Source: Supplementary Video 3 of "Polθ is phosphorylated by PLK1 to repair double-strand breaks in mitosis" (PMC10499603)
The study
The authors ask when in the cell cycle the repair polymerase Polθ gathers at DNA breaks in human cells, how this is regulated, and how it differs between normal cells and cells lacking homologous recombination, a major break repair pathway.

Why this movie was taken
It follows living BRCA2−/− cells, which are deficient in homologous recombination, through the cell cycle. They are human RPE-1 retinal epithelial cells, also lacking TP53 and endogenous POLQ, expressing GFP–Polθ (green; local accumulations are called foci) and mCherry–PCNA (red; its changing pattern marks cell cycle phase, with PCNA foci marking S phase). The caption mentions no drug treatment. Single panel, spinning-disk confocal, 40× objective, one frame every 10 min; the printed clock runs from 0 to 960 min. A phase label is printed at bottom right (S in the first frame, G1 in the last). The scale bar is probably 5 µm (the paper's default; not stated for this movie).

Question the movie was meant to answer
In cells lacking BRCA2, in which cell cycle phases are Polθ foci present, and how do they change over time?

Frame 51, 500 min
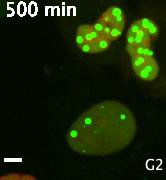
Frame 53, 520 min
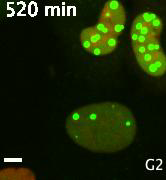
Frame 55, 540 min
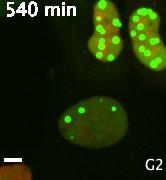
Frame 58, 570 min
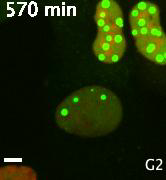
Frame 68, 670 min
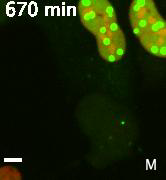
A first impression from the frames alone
Large G2 Polθ foci dissolve, smaller first, before the nucleus opens, while nucleoplasmic Polθ rebounds. Seen: the middle focus shrinks from about 560-570 min and is nearly gone by 590. The right-hand focus is gone by about 610, and the largest stays strong to 600 and then collapses. Meanwhile the nucleus shrinks and indents, its diffuse Polθ brightens, and PCNA does not. The outline is lost only by 620 min. Known: PLK1 promotes Polθ recruitment to breaks in mitosis, so a loss at mitotic entry is not the simple expectation. Inference: rising mitotic kinase activity may raise Polθ solubility and dissolve large assemblies, leaving only a small fraction truly bound at breaks. That would be two modes of accumulation with opposite responses to mitotic entry. The smaller-first order fits a global solubility shift better than independent repair events finishing together by chance.

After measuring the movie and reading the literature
Large repair-enzyme clusters shrink just before cell division
In two tracked human cells lacking BRCA2, large clusters of the repair enzyme Polθ lost more than half of their visible signal in the last half hour or so before the nucleus opened, although small clusters were still seen, or seen again, during division.

Cells lacking BRCA2 gather the repair polymerase Polθ into a few large bodies late in G2. The finding says these dissolve before the nucleus opens, smallest first, and refill the nucleoplasm.

The tests that would settle this, z-stacks, unclipped intensities, a break marker and kinase control, cannot be run on these movies. What is seen is a loss of visible focus signal in 2 of 2 tracked BRCA2-/- cells with large G2 foci. In the main movie the sum falls from 15.7k at 570 min to 6.4k at 600, a 59% loss while nuclear PCNA is unchanged, then to 2.1k at 610 as PCNA begins to slip. In Movie 5 it falls from 18.6k to 6.4k, 65%, before PCNA drops clearly. The bright neighbour agrees in part.

The nucleoplasmic rise is weaker. In the tracked cell GFP goes from 61 to 72 with flat PCNA. In Movie 5 the rise relative to PCNA is slight. Three control movies without large foci show no sustained rise. But summed diffuse GFP in the tracked nucleus fell between 570 and 590, while foci were already shrinking, so release is not shown by mass balance.

Two parts fail. The order is not smaller first: the middle focus, nearly twice the right one at 550 min, went first. And foci do not all vanish before opening: three are visible at 620 and 630, none at 650-660. These could be remnants or new recruitment, since in Movie 2 foci appear only after opening.

The best explanation, at about 55%, is partial return of Polθ from large G2 assemblies to the soluble pool in prophase. The main rival is loss of focus as the nucleus rounds: no z-stack is stated for live imaging, and the middle focus broadens as it dims. The other foci narrow, but clipping makes that weak evidence.

The cause is untested. The paper shows that CDK1 or PLK1 inhibition prevents G2 foci, which speaks against a simple kinase-dissolves-foci reading; a biphasic effect would be needed.

The source paper partly contains the finding: it states that most G2 foci pass into mitosis, and Fig. 1c shows large foci before entry and dim ones after, without measuring size. The nearest precedent is Rad51, whose foci disassemble before mitotic entry while damage marks persist. What is left as new is the timing before opening in two cells. This is a modest new case of a known kind.

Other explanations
1. Foci leave the focal plane as the nucleus rounds (25% as main cause). For: the live-imaging Methods passage read states no z-stack; the middle focus broadens as it dims (FWHM 4.5 to 5.2 px, peak 249 to 118); a right-side focus is seen again at 620. Against: same timing in Movie 5 with five foci. The right and left foci narrow (5.2 to 3.6, 7.0 to 4.1 px), but clipping widens the early values, so this is weak evidence.
2. Sites are repaired (10%). For: Polθ bodies also fade in G1 without mitotic entry (ED Fig. 9d). Against: loss close together within about 40 min; the paper says lesions pass into mitosis.
3. Leakage through the opening envelope (5% as sole cause). Cytoplasmic GFP stays 14-15 until 610, then 27.9. It may explain the final step at 610 here and at 210 in Movie 5.
4. Bleaching, display scaling or other (5%). PCNA does not fall with the foci and GFP rises.
Linked rival on the remnant: mitotic foci can arise anew. In Movie 2, with no G2 foci measured, foci appear after opening, so 'surviving remnant' is not proven at 10-min steps.

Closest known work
Nearest opened: PMC10499603 (source): same cells; foci carried into mitosis, Fig. 1c shows them small and dim after entry. Left as new: the loss starts before opening, with timing per focus and a nucleoplasmic GFP rise in one clear case. PMC2719694 (opened): Rad51 foci disassemble before mitotic entry while γH2AX persists, linked to CDK phosphorylation of the Brca2 C terminus; same kind of event, different protein, and no Rad51 foci remain in mitosis. PMC11236980 (opened): PARP1-dependent Polθ condensates in vitro, reversed by PARG; no prophase data. Abstract only: PMC12632510 (pyrenoid condensate dissolved by a kinase at division) and PMC2811157 (Cdk1/Plk1 and 53BP1 in mitosis). The two other main mitotic Polθ papers (Llorens-Agost 2021, Brambati 2023) were not returned by my searches and not opened.

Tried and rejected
Smaller-first order as evidence for a global solubility shift: rejected in the tracked cell; in Movie 5 the first two to go were smaller ones, so the order is mixed over 2 cells. All foci dissolved before opening: rejected, foci at 620-640. GFP rise as a general prophase effect: not seen in 3 of 3 control movies. Mass conservation: not testable, and the raw 2D sums at 570-590 go against it. Narrowing of foci as a test against defocus: weak, because of clipping. Focus identity across opening: not secure.

